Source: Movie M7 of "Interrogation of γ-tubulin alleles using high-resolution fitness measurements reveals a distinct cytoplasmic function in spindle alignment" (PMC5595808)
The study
The authors compare budding yeast carrying different point mutations in γ-tubulin, the protein that nucleates microtubules, using genetic interaction screens and live imaging of the mitotic spindle. In the Y362E mutant, a conserved tyrosine is replaced by glutamic acid to mimic constant phosphorylation.

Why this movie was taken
It is one of a set of single-cell examples (M2-M5 wild type, M6-M9 Y362E) used to track pre-anaphase spindles; by number this one is a Y362E cell. The cell expresses Spc42-Cerulean, which marks the two spindle pole bodies (the yeast centrosomes, at the spindle ends). Spinning-disk confocal Z-stacks were taken every 10 s for ten minutes at 25 °C; the printed clock runs from 10 to 610 s. Single panel, no scale bar. The green and red circles appear to mark the two tracked poles; which colour is the old or new pole is not stated. The magenta line is probably the hand-drawn bud neck. Microtubules are not visible.

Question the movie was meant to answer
How are the two spindle poles placed and oriented relative to the bud neck and mother-bud axis, and does this change over ten minutes?

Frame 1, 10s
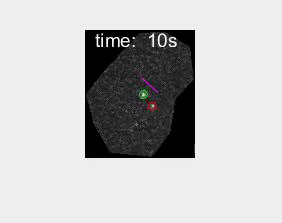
A budding yeast cell divides through a neck fixed in advance, so its spindle must be brought to that neck and turned along the mother-bud axis before anaphase. The two spindle pole bodies, marked by Spc42-Cerulean, are embedded in the nuclear envelope. γ-Tubulin complexes on their inner faces nucleate the microtubules that hold the poles apart, and those on their outer faces nucleate astral microtubules. From other work, Kar9 guides astral microtubules along actin cables with myosin, and cortical dynein pulls on them, normally directing one pole, usually the old one, toward the bud. Y362E alters γ-tubulin itself, so the movie asks whether the mutant spindle holds a steady position and orientation; the microtubules are unseen and must be inferred from the poles.

Here the cell has already separated its poles into a short, bipolar, apparently pre-anaphase spindle. Both poles lie on the same side of the presumed neck, in the larger compartment, probably the mother. The spindle sits near the neck but runs almost parallel to it, so it is positioned but not aligned: one pole is only slightly closer to the neck plane. A single frame cannot tell a transient swing from a persistent orientation defect.

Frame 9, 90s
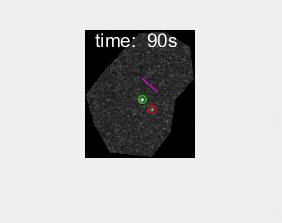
The mutant spindle is both shifting and briefly swinging, without settling into line. At 30 s the pole with the brighter Spc42 signal jumps away from the neck by most of a spindle length while its partner barely moves, so the axis swings about 35° from parallel with the dimmer pole leading. The swing is gone at 40 s, when the brighter pole has come partway back and the dimmer pole has retreated a little. The nearly parallel spindle then stays retreated until 60 s and returns partway by 80-90 s, ending about a quarter of its own length farther from the neck than at the start. Both Spc42 spots sit inside their markers at 30 s, so the swing is probably real, although it rests on one time point.

An astral pull or push acting on the brighter pole alone would explain so one-sided a movement, and later forces shared by both poles, or cell drift against the static neck reference, the joint return. Pole separation changes little, consistent with a pre-anaphase spindle whose inner microtubule forces remain balanced. By 90 s the poles are almost equally distant from the neck, so neither is clearly being led toward the bud. This interval alone cannot assign the misalignment to Y362E.

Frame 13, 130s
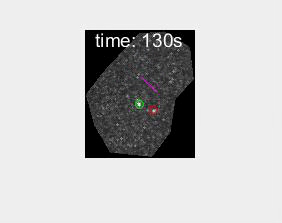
The mutant spindle is rocking again, with its two poles moving differently. The pole with the brighter Spc42 signal backs away from the neck over the interval, while the dimmer pole retreats until 110 s and then returns to about its starting distance. The spindle therefore tips one way at 110 s, with the brighter pole nearer the neck, and swings the opposite way by 130 s, leaving the dimmer pole closer by about a third of a spindle length.

Such reversals suggest that astral microtubules at each pole gain and lose cortical contact independently, with neither pole holding a sustained bud-directed pull. Pushing by growing microtubules could produce the same rocking. Separation is nearly steady; the slight lengthening at 130 s is within tracking or projection uncertainty and is not evidence of anaphase. The axis is still only about 20° from parallel to the neck, so this is not yet alignment, and one more reversal could erase the tilt.

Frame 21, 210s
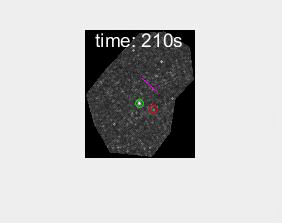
The mutant spindle keeps rocking: the tilt reached at 130 s is lost and regained twice rather than held. It lasts to 140 s, but at 150 s the pole with the brighter Spc42 signal comes neckward and its partner retreats, so the axis tips about 10° the other way. At 160 s the lead is reversed again and the axis reaches about 40° from parallel, although the leading, dimmer pole is then barely above the noise. The tilt is back near 20° at 170-180 s, almost gone at 190 s as the brighter pole again moves neckward, and 20-25° at 200-210 s. At 150 and 190 s both poles show Spc42 spots, so these returns toward parallel are probably real.

The dimmer pole leads most of the time, yet makes no net progress toward the bud. Astral forces may bias it neckward, but something repeatedly draws or pushes the brighter pole back within 10-20 s, so no attachment appears to hold the turn. Spc42 brightness alone does not show which pole is old. Separation is essentially unchanged, as expected while cohesion between sister chromatids resists outward spindle forces before anaphase. Linking the rocking to Y362E requires comparison with wild-type cells.

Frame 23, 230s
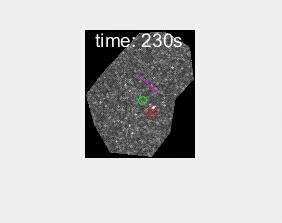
The mutant spindle first tips further toward alignment, but the turn is not clearly maintained. By 220 s the pole with the brighter Spc42 signal has backed deeper into the probable mother while the dimmer pole stays near its place, so the axis lies about 35° from parallel to the neck, as steep as the brief swings at 30 and 160 s. Because the rear pole did somewhat more of the moving, an astral pull or push acting on that pole seems likelier than the leading pole being drawn into the bud.

At 230 s the tracked poles suggest a sharp reversal, back to nearly parallel with the two poles almost equally far from the neck. This is weak evidence: neither marked pole has a distinct Spc42 spot against the noise, and the brightest point lies beside one marker, close to where the dimmer pole was 10 s earlier. Spc42 is a stable core component, so its sudden fading probably reflects focus or detection rather than pole disassembly. A real swing would need the poles to reappear in these positions.

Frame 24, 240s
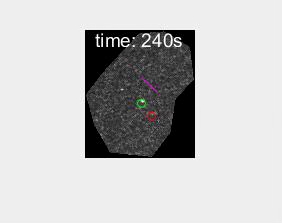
The mutant spindle again lies almost parallel to the neck, and the 230 s reversal is now better supported, at least at one end. The pole with the brighter Spc42 signal has regained a distinct spot within its marker, neckward of its deep position at 220 s, so its return is probably real. Its reappearance also fits a brief loss of detection rather than loss of the pole itself. The dimmer pole still lacks a clear Spc42 spot, leaving the exact spindle angle uncertain.

If both tracks are right, the brighter pole is now slightly nearer the neck, and the steep tilt at 220 s was a passing excursion. Astral forces on that pole probably released or reversed within 10-20 s, without a sustained hold turning the spindle into line. The markers suggest a small joint retreat into the probable mother, but it is comparable to the offset between the spot and its marker. Separation is unchanged, so there is still no sign of anaphase.

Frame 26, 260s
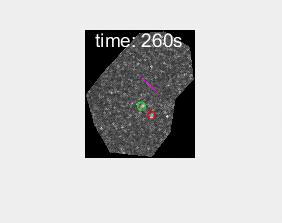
The mutant spindle has returned to lying almost exactly parallel to the neck, and this reading is firmer because both poles now show an Spc42 spot inside their markers. The dimmer pole's spot has reappeared near its 240 s position, which supports the view that its core stayed intact while its signal was lost in noise. The steep tilt at 220 s was therefore probably a passing excursion.

The brighter pole did most of the moving. It backed away from the neck, largely by 250 s, and cancelled its slight lead, while the dimmer pole barely moved. A brief neckward pull on the brighter pole's astral microtubules probably lapsed, or pushing resumed. Neither pole gained ground toward the bud.

The poles look about a fifth closer together than at 240 s. Tilting out of the projection or the uncertain earlier position of the dimmer pole could explain this as easily as real spindle shortening. Nothing suggests anaphase, and after 250 s of observation the spindle remains unaligned.

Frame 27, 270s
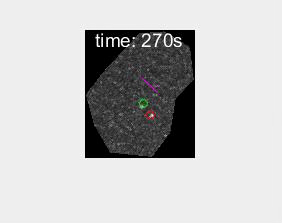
The mutant spindle may be starting another small tilt, led this time by the pole that carried the brighter Spc42 signal until now, but the evidence is thin. That pole's marker moves neckward by about a fifth of a spindle length, turning the tracked axis roughly 15° from parallel. However, no distinct Spc42 spot lies at its centre, and a faint patch on its rim sits close to where the pole was at 260 s. This pole may therefore have hardly moved.

Its usually dimmer partner shows the clearer Spc42 spot in this frame and has stayed almost in place although its marker shifted slightly. A one-frame exchange of brightness probably reflects focus or noise, because each pole keeps its own end of the spindle along the neck. If the neckward movement is real, a brief pull on that pole's astral microtubules would explain a turn around a nearly stationary partner.

Tracked separation is essentially unchanged, so the spindle still appears pre-anaphase and far from alignment.

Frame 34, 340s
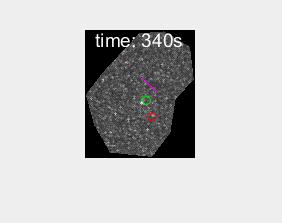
The mutant spindle stays near the neck without aligning, and the small turn suspected at 270 s does not develop. The tracked axis stays within about 15° of parallel between 280 and 330 s, swinging slightly either way, so any astral pull on one pole is probably brief or matched at the other. At 320 s and again at 340 s one marker jumps neckward, implying tilts near 15° and 25°, but each time the brightest spot lies at its edge or outside it on the side away from the neck. If those spots are the pole, the axis is still within 10° of parallel.

The poles regain about a fifth of their separation by 280-290 s and then keep it, which favors tilting or localization error over lasting shortening at 260 s. Separation is now slightly greater than in the first 220 s, but this is far short of anaphase.

The pole that was brighter from the start is again the brighter one, after the exchange at 270 s. Focus or noise probably explains that exchange, since swapping positions would require half a turn within 10 s.

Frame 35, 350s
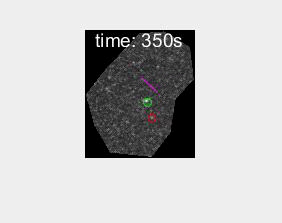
The mutant spindle now does appear tilted toward the mother-bud axis. The pole whose marker jumped neckward at 340 s shows a clear Spc42 spot inside that marker, still nearer the neck, while its partner has a fainter spot deeper in the probable mother. Measured between spots, the axis lies about 30° from parallel to the neck. This makes the tilt at 340 s more credible and weakens my suggestion that the spot outside the marker was the pole, although a swing completed by 350 s remains possible.

The leading pole holds nearly the same distance from the neck as its marker did at 340 s, while the rear pole may have retreated slightly. A bud-directed astral pull on the leading pole could hold this pose, as could pushing or pulling that keeps the rear pole deep. The tilt is at least as large as most of those at 130-210 s but has the opposite sense: the pole that lagged then now leads. The spindle has thus turned through parallel rather than returned to its earlier pose, and it is still far from full alignment. Separation is not clearly changed, with no sign of anaphase.

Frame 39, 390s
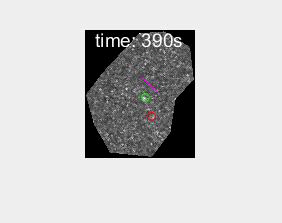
The mutant spindle probably keeps its partial tilt toward the mother-bud axis without progressing to full alignment. At 390 s the leading pole is again nearer the neck and its partner deeper in the probable mother, with the axis about 20-30° from parallel. The leading pole keeps a clear Spc42 spot throughout. It backs off slightly at 370 s, returns by 380 s, and otherwise shifts along the neck more than toward it, so it has neither entered the bud nor been lastingly released.

The rear pole is unmarked at 370-380 s, but a faint patch lies near its expected place both times. If these patches are the pole, the tilt eased to about 10-15° at 370 s and recovered to about 20-25° at 380 s. The rear marker returns at 390 s beside them, which favors lost detection over pole loss, though its spot remains faint.

A weak, sustained astral pull on the leading pole could hold this pose, as could balanced forces on both poles. Marker separation is about a fifth greater than at 350 s, but less between spots; this is too small and gradual to indicate anaphase.

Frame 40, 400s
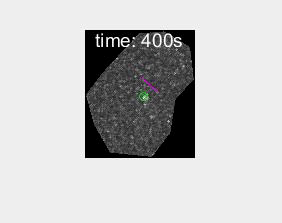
The mutant spindle probably keeps its partial tilt, with neither pole gaining on the bud. The leading pole still has a clear Spc42 spot, which stays almost in place beside the neck although its marker shifts slightly along it. The rear pole is again unmarked, but a faint patch lies almost exactly where its marker was at 390 s. If that patch is the rear pole, the axis remains about 25° from parallel to the neck and the separation is nearly unchanged.

This match favors another lapse in detection over a swing or loss of the pole, though the patch is barely above noise. A brighter speck farther away, toward the mother's edge, is a less likely candidate because it would require the spindle to lengthen by more than half in 10 s.

The leading pole's steadiness fits a weak astral hold near the neck or balanced forces; one frame cannot separate them. Nothing indicates anaphase.

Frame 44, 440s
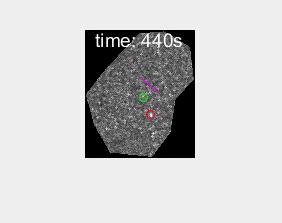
The mutant spindle holds its partial tilt beside the neck: both poles stay nearly in place for 40 s, with the axis about 20-30° from parallel to the neck and no net progress toward the bud. At 440 s the rear pole regains a clear Spc42 spot, about a tenth of a spindle length from the faint patch at 400 s. This supports that patch as the pole and weakens the alternative near the mother's edge.

The leading pole is unmarked at 430 s yet shows a bright spot in its usual place, so a missing marker can also reflect failed tracking, not only lost signal as I suggested earlier.

The pose has probably lasted since about 350 s, calmer than the earlier rocking. A persistent astral attachment near the neck or balanced forces on both poles could produce it, but apparently without enough net torque to finish alignment. Separation fluctuates by about a tenth without sustained elongation, so the spindle still looks pre-anaphase.

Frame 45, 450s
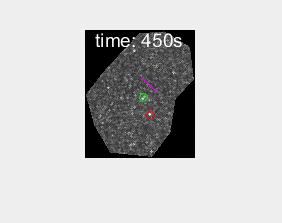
The mutant spindle did not visibly change over these 10 s: it keeps its partial tilt beside the neck, with one pole leading and its partner deeper in the probable mother. The angle is now better supported because both poles show distinct Spc42 spots inside their markers. Measured between spots, the axis is still about 25° from parallel to the neck. The rear pole's spot shifts by less than a tenth of a spindle length, which is within localization error, and separation is essentially unchanged, so there is no sign of anaphase.

The tilt has probably lasted about 100 s, although detection gaps could hide brief swings. That persistence suggests that astral forces on the two poles are restraining the spindle without enough net torque to finish the turn. A weak bud-directed attachment at the leading pole or balanced pushing and pulling would look the same here, since the microtubules are unseen.

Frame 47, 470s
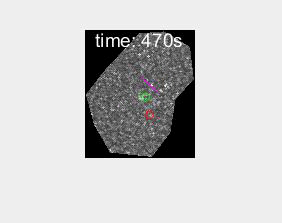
The mutant spindle probably keeps its partial tilt beside the neck, but only the first half of this interval supports that firmly. At 460 s the leading pole has a clear Spc42 spot and its partner a fainter one, and the axis between them is still about 25° from parallel to the neck. By 470 s neither marker encloses a distinct spot. The markers imply a tilt near 30°, with the leading pole less than a tenth of a spindle length closer to the neck, which is within localization error.

The brightest specks at 470 s lie on the neck and just to its bud side. If one were the leading pole, it would have been pulled sharply neckward, and the spindle would have lengthened greatly within 10 s. Noise is likelier, because several similar specks appear while both poles are faint, but a real excursion needs the next frames to exclude it. Marker separation is essentially unchanged, giving no sign of anaphase.

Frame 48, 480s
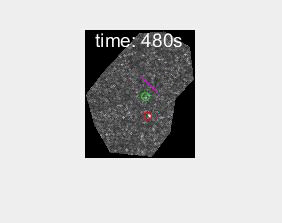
The mutant spindle keeps its partial tilt and may be turning slightly further toward the mother-bud axis. The rear pole again shows a strong Spc42 spot inside its marker, about a tenth of a spindle length deeper in the probable mother than its marker was at 470 s, while the leading pole's marker barely moves. The axis now lies roughly 35-40° from parallel to the neck, as steep as the brief 220 s excursion but in the opposite sense, with the other pole leading. The gain of about 5° is within localization error, especially since the leading pole's own spot remains faint.

The bright specks on and beyond the neck have vanished, which supports reading them as noise rather than a pole pulled sharply neckward.

If the small turn is real, the rear pole made most of it, so astral pulling or pushing that holds that pole deep is a likelier cause than a new pull drawing its partner into the bud. Separation rises by about a tenth, which alone is not evidence of anaphase.

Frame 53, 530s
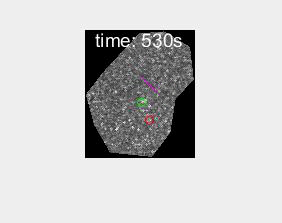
The mutant spindle is losing part of its tilt because its leading pole is backing away from the neck, so the slight further turn I suspected at 480 s was not sustained. This pole retreats over 490-500 s, partly recovers at 510 s, then retreats again; by 530 s it is about a third of a spindle length deeper in the probable mother. Its partner moves mainly along the neck, and the axis falls from roughly 35° to about 20° from parallel.

A weakening bud-directed astral pull on the leading pole would explain this, as would pushing from the cortex. The earlier pose therefore depended at least partly on forces at this pole, rather than only on a deeply held rear pole.

The leading pole shows a clear Spc42 spot at 520 s, before the last step, but at 530 s noise is high and a speck lies beside its marker, so that step is less certain. Separation changes by less than a tenth, with no sign of anaphase.

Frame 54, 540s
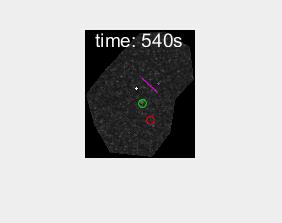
The mutant spindle did not clearly move: it stays in the probable mother compartment, slightly tilted, with the leading pole still backed away from the neck. The tracked axis is about 15-20° from parallel, and the further loss of tilt is within localization error. A faint spot inside the leading pole's marker weakly supports the last retreat step, which I treated as uncertain at 530 s. The rear pole has no distinct Spc42 spot, so its position rests on the tracking alone.

An intense, pinpoint speck on the mother side of the neck is probably a detector or cosmic-ray event, and scaling the display to it would dim both poles. If it were the leading pole, the spindle would have nearly doubled in length within 10 s, much faster than anaphase elongation known from other work in budding yeast.

The bud-directed astral pull has apparently not recovered, although balanced pushing and pulling would look the same. Tracked separation is essentially unchanged, consistent with a pre-anaphase spindle.

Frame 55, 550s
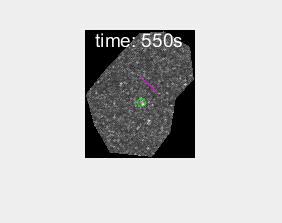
The mutant spindle probably stays in its retreated, partly tilted pose, with no recovered pull toward the bud. The leading pole now has a clear Spc42 spot almost exactly where its faint spot lay at 540 s, so the retreat by 530 s looks like a real, maintained backing away from the neck. The intense speck near the neck has vanished, which supports a detector event rather than a displaced pole.

The rear pole is unmarked, but a patch brighter than most of the surrounding noise lies about a seventh of a spindle length deeper in the probable mother than its 540 s marker. If this is the pole, the tilt is about 25° from parallel to the neck, slightly more than before, and separation is nearly unchanged. That shift is within localization error. A real one would suggest astral forces moving the rear pole away from the neck, not bud-directed capture of its partner. There is still no sign of anaphase.

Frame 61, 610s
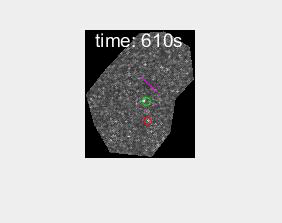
The mutant spindle loses most of its tilt and then regains it, ending at about the steepest angle seen here but still unaligned. By 570-580 s the tracked axis is within about 10° of parallel to the neck, as the rear pole comes neckward, though its Spc42 spot is weak. The leading pole then moves neckward by about a quarter of a spindle length at 590 s, and the rear pole backs deeper into the probable mother, mostly by 610 s. Both poles finally show Spc42 spots, which put the axis about 35-40° from parallel.

Renewed bud-directed pulling at the leading pole, followed by pulling or pushing that moved the rear pole deeper, would explain this turn. Separation fluctuates with no rapid elongation, so the spindle still looks pre-anaphase, but its projected length has averaged about a third more since 390 s than in the first 220 s.

Over ten minutes the spindle stayed near the neck on the mother side. It first rocked, often with its initially dimmer pole leading, then turned through parallel and tilted with the other pole leading. Astral forces probably position this spindle without holding it in line; attributing that to Y362E requires many cells and wild-type comparison.

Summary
Inner spindle microtubules, nucleated at poles in the nuclear envelope, keep this spindle short and bipolar. Unseen astral microtubules must place it beside the neck and turn it along the mother-bud axis. Over ten minutes this presumed Y362E cell kept both poles on the same, probably mother, side of the neck. The spindle began close to the neck and nearly parallel to it (10 s), swung about 35° for one time point (30 s), and came back retreated. From 130 to 220 s it rocked between near-parallel and 20-40° tilts, mostly with the initially dimmer pole leading. It then lay within about 15° of parallel (about 230-330 s) and turned through it, so that the other pole led. From about 350 to 510 s it mostly held a tilt of 20-40° in this new sense, despite detection gaps. Its leading pole backed away (by 530 s), the tilt fell to about 10° (570-580 s), and it recovered to 35-40° (610 s). Changing astral pulling or pushing probably drove these turns. Neither pole entered the bud, and no anaphase was seen.

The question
The movie answers this partly. Placement is fairly clear: both poles stay in the probable mother, with the spindle midpoint farther from the neck at 610 s than at 10 s. Orientation changes in size and in sense, but the spindle never aligns with the mother-bud axis. Spc42 fades into noise as the movie goes on; with missing markers and 10 s sampling, single-frame swings (30, 160, 230 s) are uncertain. The neck is an assumed static line, the cell outline is not visible, and angles are projected. Companion cells warn against blaming the mutation: by the same measurement the median angle from the neck was about 20°, 60° and 65° in three wild-type examples (M2-M4), and about 15°, 15° and 65° in three Y362E examples (M6, this cell, M8). In other work most wild-type cells with asymmetric Kar9 also lacked perfectly aligned pre-anaphase spindles (PMC7895971).

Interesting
1. The lead changes hands. One pole leads in most tilted frames from 130 to 220 s, the other in nearly all marked frames from 230 s on. Each pole keeps its own end of the spindle along the neck, so this is a turn through parallel, not a swap of tracks. Bud-directed astral attachment may have moved from one pole to the other. Confidence is moderate. Test with an old-pole fluorescent timer and Kar9 imaging.

2. Mean projected pole separation rises by about a third, from the first 220 s to after 390 s, a trend that frame-to-frame comparison hid. Pre-anaphase spindles elsewhere grow at about 0.15 nm/s (PMC7895971), only about 0.1 µm in ten minutes and probably too little. Flattening of a spindle first tilted within the Z-stack could add to it. The rise is not specific to the mutant: wild-type M4 also lengthens, by roughly 40%. Confidence in the rise is good, in its cause low; measure three-dimensional length with a securin or cohesin reporter.

3. Both poles made the late tilt. Between those same periods the rear pole backed away by nearly half an early spindle length and its partner came neckward by about a quarter. Opposed astral forces or spindle lengthening would fit. Confidence is moderate, because cell drift cannot be measured. Image astral microtubules and a neck marker together, with and without dynein or Kar9.

